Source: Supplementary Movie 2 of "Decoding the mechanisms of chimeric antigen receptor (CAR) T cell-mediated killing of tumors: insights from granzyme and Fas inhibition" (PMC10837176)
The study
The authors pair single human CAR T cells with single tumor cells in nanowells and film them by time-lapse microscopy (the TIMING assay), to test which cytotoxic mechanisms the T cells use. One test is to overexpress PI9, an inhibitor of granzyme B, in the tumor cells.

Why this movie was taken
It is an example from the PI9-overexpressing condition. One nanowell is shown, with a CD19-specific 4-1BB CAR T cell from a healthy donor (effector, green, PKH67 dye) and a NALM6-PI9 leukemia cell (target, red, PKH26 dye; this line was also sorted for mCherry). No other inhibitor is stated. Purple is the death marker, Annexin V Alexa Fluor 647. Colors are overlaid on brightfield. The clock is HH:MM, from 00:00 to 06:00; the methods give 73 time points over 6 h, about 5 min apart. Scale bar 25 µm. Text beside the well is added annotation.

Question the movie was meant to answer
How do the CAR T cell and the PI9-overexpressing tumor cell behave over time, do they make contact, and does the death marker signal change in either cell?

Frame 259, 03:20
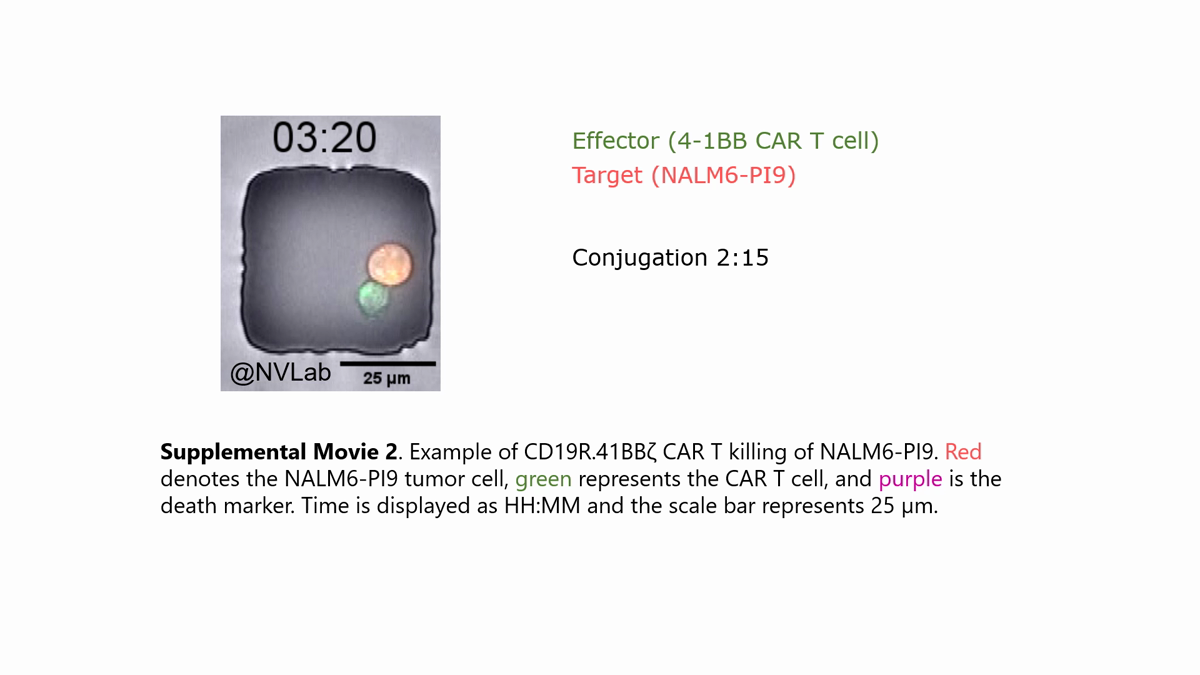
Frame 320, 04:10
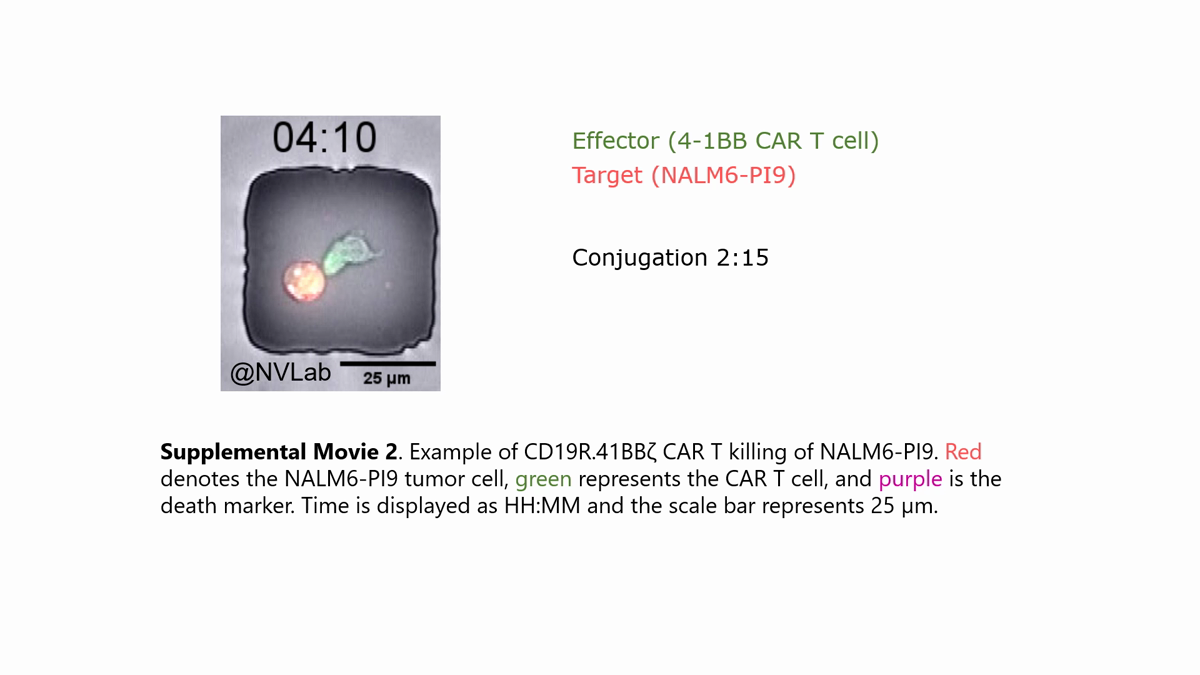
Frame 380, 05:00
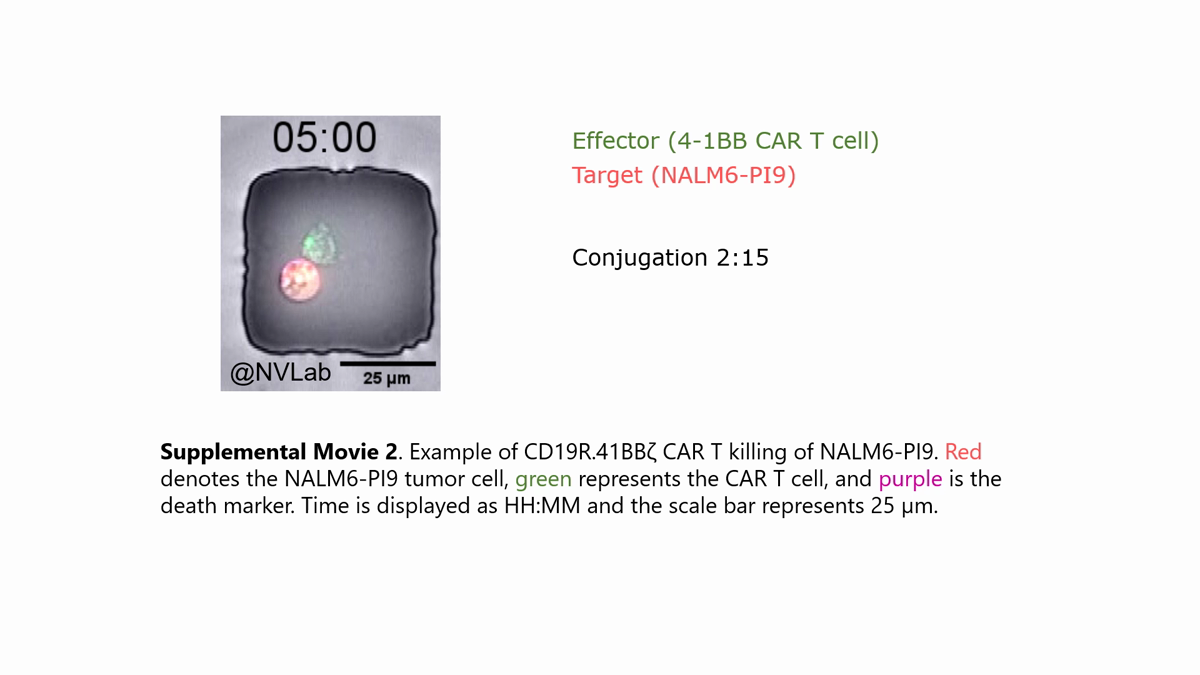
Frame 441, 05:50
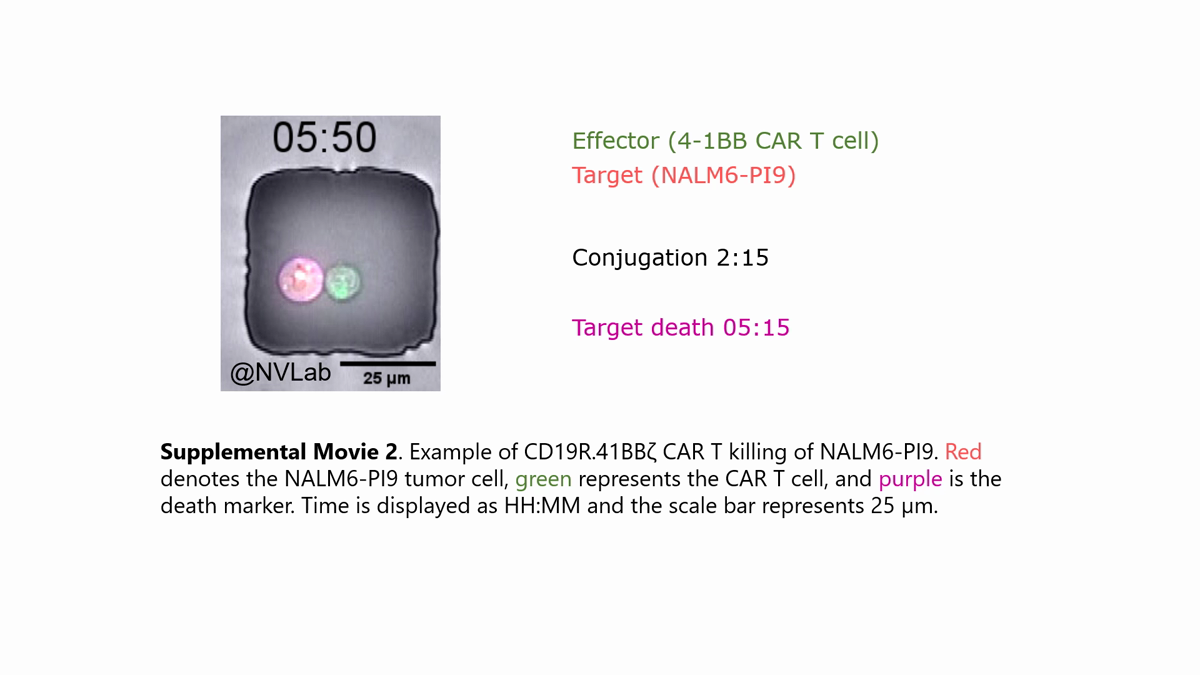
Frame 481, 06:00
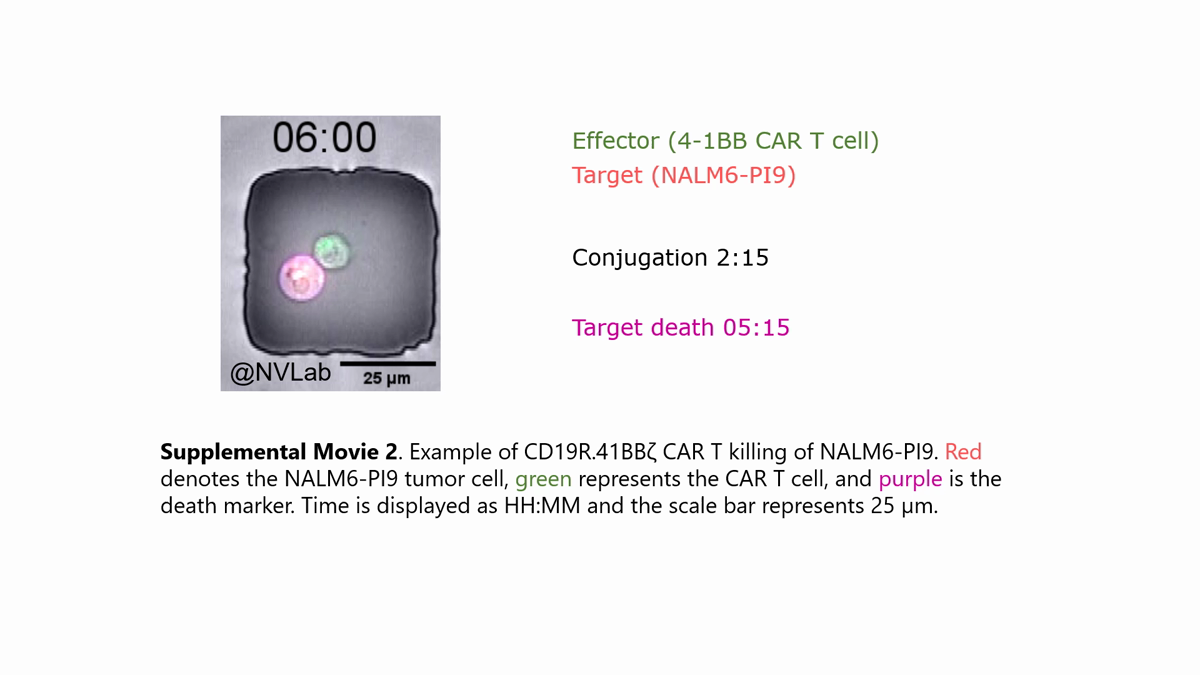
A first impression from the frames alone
The target becomes pinned once it starts to bleb: from being carried to being orbited. Seen: from 02:55 to 03:45 the target is carried and swung by many micrometers per step, often around a nearly stationary T cell. From about 03:45-04:05 to 06:00 it stays within roughly 1-2 µm of one place in the sampled frames, although the T cell stretches away at 04:10 and 04:25 and later slides around it both ways. The mechanical roles reverse around the time of blebbing. Inference: the dying cell may stick to the floor, the T cell may stop exerting strong traction, or the interface may become slippery as cortical tension or ligand anchorage is lost. Loss of carriage could be a label-free sign of an effective hit, earlier than Annexin V.

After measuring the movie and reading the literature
Dragged leukemia cell stops moving as it dies
In one well a killer T cell drags a leukemia cell around for about an hour, then the leukemia cell stays put once it has blebbed and rounded up although the T cell keeps shifting beside it; but attached leukemia cells also stayed put while alive in both leukemia wells, so the stillness is not shown to be a sign of dying.

A CAR T cell and one leukemia cell share a nanowell. I tracked both in all 73 distinct images relative to the well walls. The tests that would show a cause (floor adhesion, traction, non-killing wells, many events) cannot be run on these files.

What happens in this one well is clear. Untouched, the leukemia cell moves a median 0.49 µm per 5 min, close to tracking noise. The T cell attaches at 2:15 and rounds up, and for 30 min the target stays just as still (0.15 µm). From 2:45 to 3:45 the target moves a median 8.2 µm, up to 20 µm, per frame and crosses the well. It slows by 3:45, blebs at 3:50-3:55, and from 4:05 to 6:00 the rounded target barely moves (0.69 µm, spread 0.73 µm), although the attached T cell makes some steps of 5-7 µm and at 4:10 and 4:25 stretches away on a narrow waist. The first reader saw this correctly. 'Orbited' overstates a back-and-forth arc of about 95 degrees, and the T cell was mostly moving during carriage.

The reading is weaker. Stillness is the default for this cell. What needs explaining is the hour of hauling; its end overlaps blebbing once. The T cell also slowed, from 6.2 to 2.5 µm per frame. Against slowing as a full answer, T cell step size did not set target step size: small T cell steps went with large target steps during carriage, and the reverse later. Floor grip, a soft tether and a slipping interface all remain possible and untested.

The other movies do not give a rule: 0 of 3 show the switch. In Movie 1 a living, attached target was still (0.49 µm) while its T cell moved 3-11 µm per step, then rocked about one spot; the T cell left shortly before clear blebbing. In Movies 3 and 4 SkOV3 targets moved while blebbing, in Movie 4 faster than before, and became still later. That meets in part the first reader's own criterion for refutation, though line and well treatment differ.

As an early sign it offers little: blebs show first, and a blue, marker-like rise begins at about the same time, well before the annotated death at 5:15, with uncertain onset because colors are overlaid on brightfield.

The source paper does not report target displacement in the passages and figures I opened. Dragging, tugging while attached and laps around a target are described for NK cells (PMC3945532). I call this a real single event of a known kind, with the link to dying unproven.

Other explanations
With the best explanation (45%) these share the remaining probability. (1) The dying cell sticks to the floor or gains friction: about 30%. For: no following during T cell stretches; dead targets still in 4 of 4 movies. Against: living NALM6 cells are equally still, untouched and in early conjugates; 2 of 2 SkOV3 targets move on while blebbing (different line, PLL-PEG-treated wells). (2) Slippery or weakened interface: about 20%. For: T cell shifts through 95 degrees and stretches on a waist without moving the target. Against: no clear detachment to 6:00; a T cell also works around a still living target in Movie 1. (3) Artefact (drift, repeats, tracking): under 3%; walls agree, frames are distinct, the T cell keeps moving. A separate question is timing: with one event, chance overlap of the end of hauling with blebbing is perhaps 30-40%. Trapping at a wall is unlikely: the target stops well inside the well.

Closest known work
Nearest: PMC3945532 (opened, passages; NK cells in microwells). It separates a rounded 'conjugation' phase from an 'attachment' phase in which the cell stays attached but visibly seeks to migrate away; NK cells were occasionally observed to drag targets after conjugation (data not shown); and 'motile scanning' includes laps around a target. Same: dragging, tugging while attached, moving around a target. What is left: the measured end of carriage around blebbing, in a CAR T cell, in one event. PMC10563152 (opened, passages; TIMING): label-free detection of apoptotic bodies because Annexin V is late and inconsistent; same goal, uses shape and not carriage. PMC4011687 (opened, passages): CTL kinematics and killing; no carriage match in the passage returned. PMC12935997 (not opened, abstract opening): label-free TIMING behavior profiling. Searches in checks showed no report of carriage ending at target blebbing; search covers titles and abstracts only.

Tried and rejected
First drift correction was partly locked onto static overlay; replaced, conclusions unchanged. Color-threshold tracking of the Movie 1 target failed under T cell overlap; circle fitting used, checked by eye on a registered montage, so single large steps there are not trusted. In Movies 3 and 4 wall matching was poorer (some low scores) and blebs change the outline, so only large contrasts (5-7 vs 0.2-0.3 µm) are used. 'Earlier than Annexin V' tested: blue minus background around the target is -10 before contact, -30 to -1 during carriage, about +6 at 3:55-4:00, +4 at 4:05-4:15, +9 at 4:20-4:35, +26 at 5:05-5:15, +64 at the end. The rise begins around the stop, not clearly after it; color is mixed with brightfield and focus, so onset is uncertain and the test is not decisive. Angles during carriage are aliased at 5 min sampling and not used. Not runnable here: traction, adhesion, non-killing wells, matched T cell motion over many events.

